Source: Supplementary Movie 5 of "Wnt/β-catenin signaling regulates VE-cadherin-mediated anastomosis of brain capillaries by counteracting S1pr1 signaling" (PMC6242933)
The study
The authors film hindbrain capillaries, called central arteries (CtAs), forming in living zebrafish embryos, and block Wnt signalling at chosen times with the inhibitor IWR-1 or a dominant-negative Tcf to test what it does in this process.

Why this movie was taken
It is the control, a wild-type embryo given only the solvent DMSO (from 26 hpf according to the movie description), for comparison with an IWR-1-treated embryo. The transgene Tg(fli1a:lifeact-GFP) labels the actin cytoskeleton of endothelial cells, shown here in greyscale. Single panel, confocal time-lapse, dorsal view, anterior to the left. According to the paper, CtAs arise from two bilateral vessels, the primordial hindbrain channels; the basilar artery is another hindbrain vessel. Filming starts at around 32 hpf, with stacks about 15 min apart; the printed clock runs from about 0:15 to 13:58 (h:min). Scale bar 20 µm.

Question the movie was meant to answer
How do the CtAs of a control embryo change in shape, position and relation to neighbouring vessels over this period, and with what timing?

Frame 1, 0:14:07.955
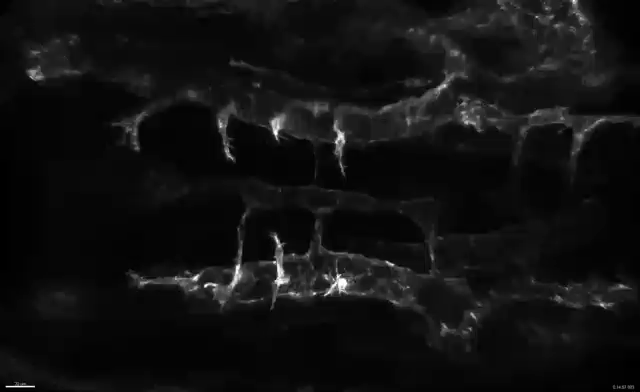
Endothelial cells of the two primordial hindbrain channels are sending the first central arteries into the hindbrain. In a control embryo at about 32 hpf, this is early sprouting. The channels run anterior to posterior on either side of the midline, and the fainter vessel between them is most likely the basilar artery. From other work, CtA tip cells leave the channels under VEGF and other guidance cues, invade the neural tissue dorsally and medially, then join the basilar artery or each other and open lumens. Wnt/β-catenin signalling is active in brain endothelium, and the study asks what it contributes; this DMSO embryo sets the normal course.

Several sprouts on both channels are short, unconnected and rich in Lifeact-labelled actin, with spiky filopodia at their tips, as expected of migrating tip cells. Their different lengths show that they are not synchronised. The compact, bright cell with radiating protrusions on one channel is probably a sprout rising toward the viewer, though a rounding cell is possible. Three slender links already seem to join that channel to the midline vessel, with a thinner one opposite. These could be early CtAs or older connections, and the dorsal projection can superimpose vessels at different depths.

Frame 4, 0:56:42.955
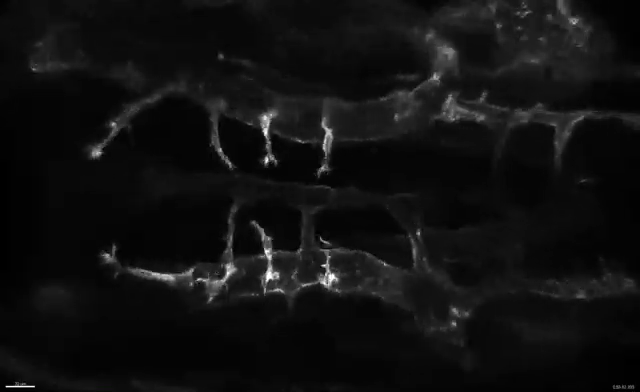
Tip cells are pushing the central arteries inward at different rates, each sprout apparently keeping its own schedule. The shortest stub advances most, gaining roughly 18 µm toward the midline in about 43 min and ending in a splayed, filopodial tip. Its more posterior neighbour hardly lengthens, though its tip also spreads, while the more anterior one grows modestly and becomes smoother. The compact cell on the opposite channel extends a slender process medially, which supports the sprout interpretation over rounding. The break near its tip may be a movement artefact. The leading anterior sprouts also extend, and one replaces its forked tip with a single dominant one, probably by retracting the losing branch.

The middle link to the presumed basilar artery widens and the posterior one also looks broader, which fits lumen opening, although no flow marker confirms it. The very thin opposite link is gone by the next time point; it may have retracted or left the imaged depth. No new sprout-to-artery junction is clear yet.

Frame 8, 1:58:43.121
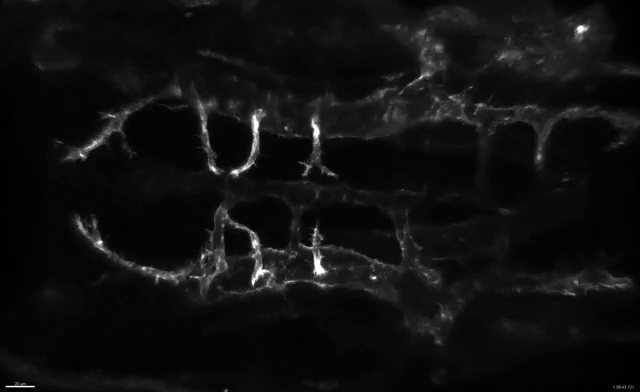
Central arteries are moving from invasion to connection, and their tips turn toward other vessels. On the channel opposite the fastest stub, one sprout bends anteriorly, reaches the anterior link near its midline end by about 1:45, and still appears attached at 1:58. This is probably anastomosis, though the projection cannot exclude crossing at different depths. Across the midline vessel, the former stub curves anteriorly while its neighbour's tip straightens to face it; their bright tips are now only 4-9 µm apart, and fine filopodia already reach into the gap. Shared guidance cues or filopodial contact could explain this convergence.

The next posterior sprout instead opens into a broad, filopodia-rich fork, probably sampling alternative routes. Its counterpart opposite is now continuous from its actin-rich base, supporting a movement artefact behind the earlier break.

The anterior link widens, with brighter edges around a dim centre, suggesting lumen expansion. The middle link is widest at about 1:29 and then narrows, so its earlier apparent opening was not sustained; altered flow or early regression could be responsible.

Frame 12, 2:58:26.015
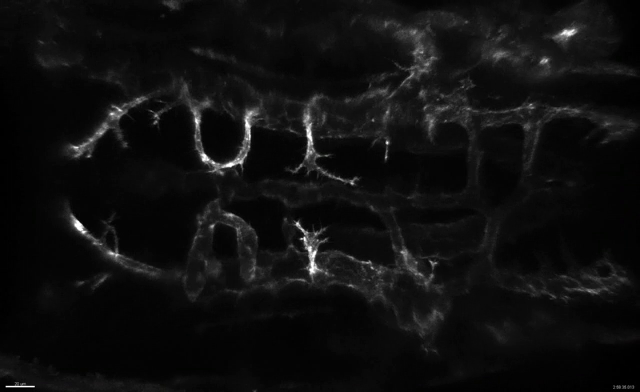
Central arteries are now connecting and opening, while one older link is lost and new sprouts start. The two facing tips meet at an actin-rich point by about 2:30, and by 2:58 the cells form a smooth arch. They have probably anastomosed with each other before either clearly joins the basilar artery.

Across the midline, the curved sprout dilates first near the anterior link, then along its length toward the channel by 2:44. This supports the earlier anastomosis and suggests that lumen opening, perhaps driven by blood pressure, spreads from the connected end. Cortical Lifeact then dims, as might follow cell spreading and thinning. The link's channel-side base also swells.

The middle link thins and loses continuity, leaving a remnant, so regression now seems likelier than a passing change in flow. The adjacent sprout branches, with one arm reaching toward that remnant. Opposite, the forked sprout roughly doubles its posterior arm to about 35 µm while keeping the other. Behind it, two new actin-rich sprouts emerge from the same channel between about 2:30 and 2:58, so sprouting continues posteriorly while anterior arteries are already opening.

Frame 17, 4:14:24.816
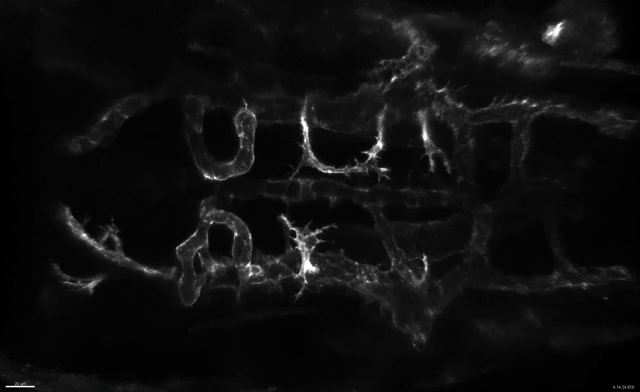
Central arteries are opening as paired loops while the same joining step repeats farther back. The arch made by the two facing sprouts stays narrow and actin-rich until about 3:29. By 3:44 its posterior limb has ballooned to the apex, and by 3:59 the anterior limb has opened too. This supports true anastomosis at about 2:30, with a lumen following over an hour later. The abrupt inflation suggests fluid entering under pressure, but its source is unresolved: the first limb to open ends in a rounded bulb beside the channel, while the apex lies against the presumed basilar artery with no clear junction. Lifeact dims as the walls spread, and the anteriormost vessel on this side also dims and widens by 3:59.

Just posteriorly, the forked sprout's long arm meets a thin process from one of the newer sprouts by about 3:14, and the bridge thickens into a second arch. The fork's other arm shrinks to a fine protrusion, so contact probably favours one branch. The sprout behind roughly doubles to 40 µm and forks.

Opposite, the branched sprout keeps probing without a clear connection. A small gap opens within the swollen base of the anterior link and enlarges, while the link's tie to the midline vessel thins to a faint thread and fades from view.

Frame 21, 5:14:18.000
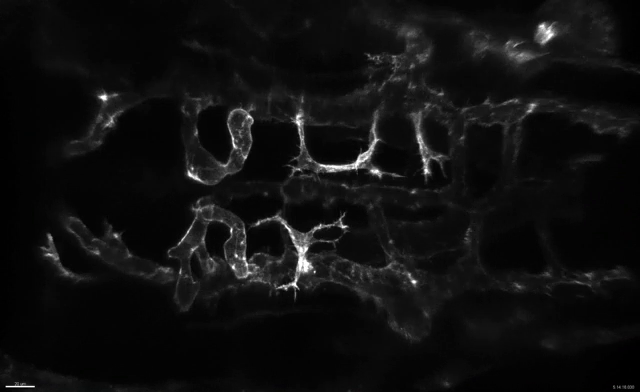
Central arteries are reaching toward neighbours on their own side, while connection and lumen opening prove separable. The second arch has been bridged for about two hours, yet stays narrow and rich in Lifeact. The first opened little more than an hour after contact and remains wide, so a stable contact evidently does not fix when the lumen opens. The second arch's posterior corner extends a protrusion toward the next sprout, whose forked tip barely advances; the gap roughly halves to about 15 µm.

Opposite, the branched sprout resolves into two main arms. The anterior one turns at a faint thread to the presumed basilar artery, probably the remnant of the middle link, then nearly reaches the opened loop. The posterior arm lengthens to about 30 µm. No fusion is clear.

The anteriormost vessel on that side inflates from its anterior end by 4:29 and along its length by 4:44, suggesting rapid lumen opening. A hooked posterior sprout shrinks to a bright spot, probably retracting. Posterior links narrow or fade, although a depth change could contribute.

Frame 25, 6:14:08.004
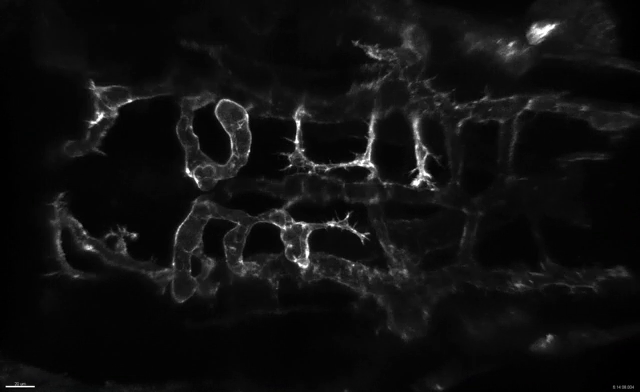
Central arteries are now opening one another: a lumen spreads through a new same-side connection. The branched sprout's anterior arm touches the opened loop by 5:29 and is still thread-like at 5:44. By 5:59 that bridge has become a tube, and by 6:14 the trunk has ballooned nearly to its base, losing its protrusions beyond the channel as if changing from migration to tube. The opening runs from the bridge into the trunk. The open loop could supply the pressure, but so could the presumed basilar artery: the thread from it, probably the medial remnant of the middle link, brightens and thickens from 5:14 and joins the bridge where the arm bends, while the remnant's channel-side part disappears. The sprout may thus have taken over the old link's midline connection. Its posterior arm stays narrow and filopodial.

The second arch remains narrow about three hours after bridging, perhaps because its sprouts still lack an open supply. Its posterior corner redirects its protrusion medially and overlaps the edge of the midline vessel by about 5:59, while the next sprout advances several micrometres and gathers its fork into a compact tip beside it. Either could be in contact, though depth is unresolved. The first loop's posterior limb widens further at its rounded channel-side end.

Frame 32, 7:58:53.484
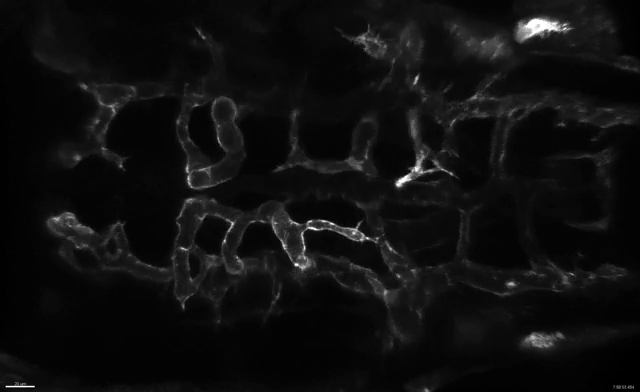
Central arteries are again opening after contact, and the long-delayed second arch finally inflates. Its posterior corner, already overlapping the edge of the presumed basilar artery with a fine protrusion, gathers into a thick, actin-rich foot there by about 7:14. Between 7:44 and 7:58 the posterior limb balloons, while the arch loses most filopodia and its peak Lifeact signal falls about threefold. The neighbouring sprout stays bright, so this is not general fading. The lumen appears over four hours after bridging but about two hours after that first overlap and within an hour of the foot forming, so the arch probably needed a connection beyond its partner sprout. Depth leaves that junction unproven, and the anterior limb remains narrow.

Opposite, the branched sprout's posterior arm touches the oblique posterior link by about 7:14. It hollows along much of its length, and its distal part begins to swell by 7:44-7:58, its last stretch still thread-like.

The next sprout keeps a bright foot beside the midline and sends an arm posteriorly, still exploring. The first loop's posterior limb narrows, so lumen width stays adjustable after opening.

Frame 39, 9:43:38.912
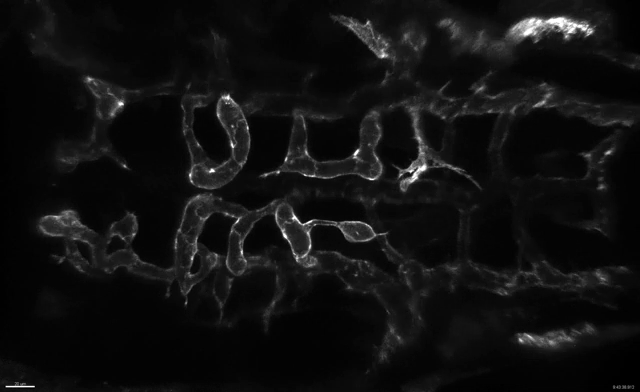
Central arteries are turning opened segments into continuous tubes, but lumens can still pinch shut. In the second arch, the anterior limb swells at its corner by about 8:13 and along its length by 8:28, while the crossbar stays thin. The crossbar widens between 8:43 and 9:13, so lumens in the two limbs probably met across it. Strong junction-like Lifeact lines remain at the corners, and the anterior corner, although open, sends a filopodial process anteriorly, so the tube is still sprouting.

Opposite, the posterior arm's lumen concentrates in a distal pocket at 8:13, the whole arm collapses at 8:28, and the lumen reopens by 8:43. The pocket then balloons until 9:43 as the neck behind it thins almost to a thread, while its tip still reaches across the oblique link. Fluid is probably trapped between two constricted, unstable connections.

The bright posterior sprout lengthens its posterior arm from about 20 to 40 µm and its trunk stays narrow, so its foot by the midline has not yet brought a continuous lumen. The first loop gathers actin at its posterior channel-side end, perhaps reinforcing or remodelling it.

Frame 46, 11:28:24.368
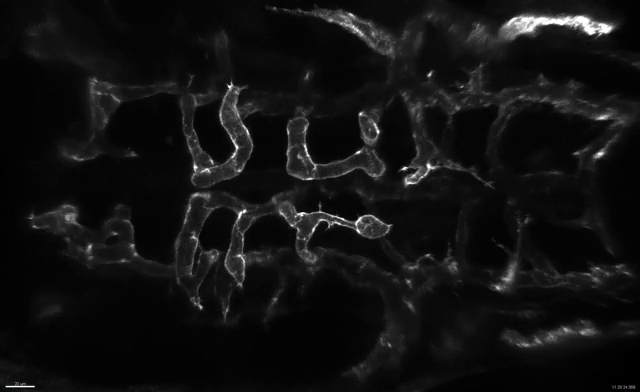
Central arteries are refining an open network in which lumens are still fragile. The posterior arm's pocket lengthens until about 10:58, collapses to actin-rich spots by 11:13 and balloons again by 11:28. Such rapid reversal fits fluid moving through an intermittently open neck, or actomyosin squeezing, rather than steady growth. In other zebrafish vessels that are joining or regressing, lumens likewise collapse and re-form while flow is intermittent (PMC4401649). The arm's tip still overlies the oblique link, whose channel-side part ends at the pocket, and its filopodia reach past it, so contact persists without proof of a shared lumen. The trunk slims, and the neck grows fine protrusions.

In the second arch, the anterior corner withdraws its filopodial process by 10:43 as that limb widens, apparently abandoning a failed branch. The posterior limb stays open until 10:58, then pinches into a closed, actin-rimmed oval, so even perfused-looking segments can constrict.

The bright posterior sprout's trunk dims and broadens, probably starting to open, though its exploratory arm gains little. Opposite and farther back, an actin-rich process with a filopodial tip rises from the channel beside an older link from about 9:58 and thickens by 11:28, a late sprout extending medially.

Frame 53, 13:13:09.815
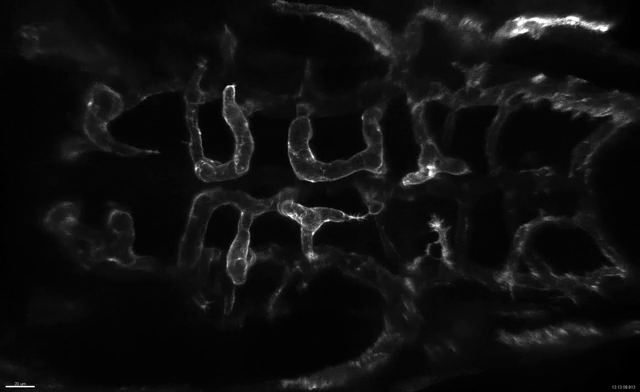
Central arteries are consolidating the second arch, while late sprouting and joining continue behind it. The arch's pinched posterior limb reopens gradually from 11:43 and is continuous with the crossbar by about 12:43. Its anterior limb then narrows and fills with bright Lifeact at 12:58, yet by 13:13 the whole arch is a smooth, wide tube. Both constrictions were reversible and not pruning.

Opposite, the posterior arm's pocket collapses at 11:43, refills at 11:58, then shrinks to a small ring on a filopodial thread, while the proximal arm widens. The ring sits against the oblique link's midline-side part, which has swollen, while the channel-side part thins. The arm may be taking over the link's midline end, though depth is unresolved.

The bright posterior sprout's exploratory arm shortens from roughly 45 to 27 µm and becomes a wide, dim-centred tube by 12:43-13:13, trading probing for a lumen. Opposite it, a new filopodial sprout rises from the channel by about 11:58. The late sprout behind that turns posteriorly and joins a process from the next vessel by about 12:43-12:58, forming another same-side arch. The anteriormost vessel on the second arch's side, opened hours before, swells again into a smooth hook between 12:58 and 13:13.

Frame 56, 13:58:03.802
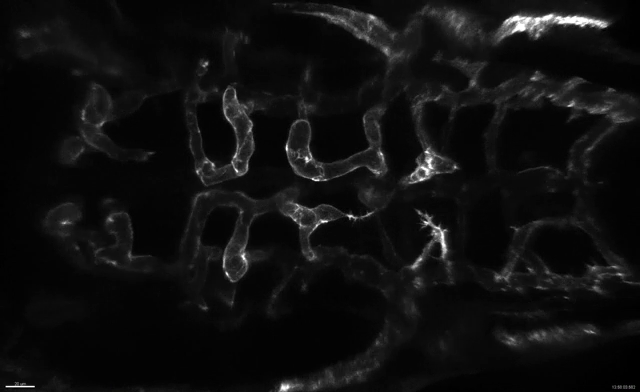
Central arteries end the sequence as a mixed network, with opened arches being refined while the newest sprout still invades. The second arch stays open throughout. The Lifeact lines across its anterior limb persist, condensing by 13:28 and then breaking into small rings. Endothelial cells are probably rearranging their junctions there, although trapped lumen pockets could look similar.

Opposite, the posterior arm's terminal ring is gone by 13:28 and does not refill. A filopodial thread still reaches the swollen vessel near the midline, while the arm tapers behind it, so contact persists without a continuous lumen.

The late sprout advances roughly 13 µm anteriorly and medially and splays its tip. Its thin side loop thickens by 13:43 into a second actin-rich root on the channel, suggesting that two cells, or two roots of one cell, support it.

Across from it, the bright posterior sprout's opened arm is still a wide, dim-centred tube at 13:28. By 13:58 the arm and trunk have narrowed, and the tip region brightens into actin-rimmed compartments. Its new lumen is probably constricting and fragmenting, as lumens did elsewhere, though active cell rearrangement is possible. The neighbouring first loop remains open with little net change.

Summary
Endothelial cells leave the primordial hindbrain channels as actin-rich, filopodial sprouts and build the central arteries (CtAs) by migration, contact and lumen opening. At 0:14 several sprouts of different lengths were already advancing medially. They then turned along the anterior-posterior axis: one sprout met an older link by about 1:45, two neighbours formed an arch by about 2:30, and a second arch was bridged by about 3:14, while the middle link was lost and two further sprouts emerged. The curved sprout opened at about 2:44 and the first arch by 3:59. A lumen then ran through a new bridge, which also met a strengthening thread to the midline vessel, into the neighbouring sprout by 5:59-6:14; the second arch opened between 7:44 and 9:13. Lifeact dimmed and filopodia declined as tubes widened, consistent with migrating cells spreading into vessel walls; blood pressure probably contributed. Later hours brought pinching, reopening and junction rearrangement. Another same-side arch joined at about 12:43-12:58 and a new sprout rose by about 11:58, so the network was still mixed at 13:58.

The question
Control CtAs change from separate, spiky sprouts directed medially (0:14) into smooth tubes joined to same-side neighbours (2:58, 6:14, 9:43). Most clear connections appeared between about 1:45 and 5:29, with a further arch near 12:50. Lumens followed after about half an hour (bridge to the branched sprout), one hour (curved sprout), just over one hour (first arch) and more than four hours (second arch); the movie description gives an average below two hours, so the second arch is a slow case. The movie answers clearly for shape and sequence, but only partly for connections: basilar artery junctions are unproven in projection, flow is unlabelled, and sprouting began before filming and continued at 13:58. One control embryo supplies a baseline; it cannot show what Wnt does without the IWR-1 comparison.

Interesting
1. Lumen opening is separable from contact. The first arch opened little more than an hour after bridging, the second after more than four, about two hours after a protrusion first overlapped the midline vessel and within an hour of a thick foot forming there. Access to pressure may set the delay. The delay is fairly certain, the cause uncertain; label blood or plasma and stop the heartbeat before opening.

2. One arm's lumen repeatedly collapsed and refilled between about 8:28 and 12:00, then disappeared. Fluid may pass an unstable neck, or actomyosin may squeeze it; in other zebrafish vessels, lumens collapse and re-form during intermittent flow (PMC4401649). The reversals are clear, the mechanism is not; combine faster imaging with membrane, dye and myosin reporters, then inhibit myosin locally.

3. Opened loops end in rounded, sometimes narrow-necked limbs beside the channels (first arch at 6:14, second at 13:58), and another control embryo of the study shows similar ends. Meanwhile two sprouts meet the midline-side parts of older links whose channel-side parts thin or vanish. CtAs may be disconnecting from the channels and switching supply; in the zebrafish eye, a new sprout joining a perfused vessel is followed by detachment of part of the old one (PMC3795766). Confidence is low, because limbs could turn in depth; check individual z-slices, junction labels and microangiography, and follow the embryo longer.

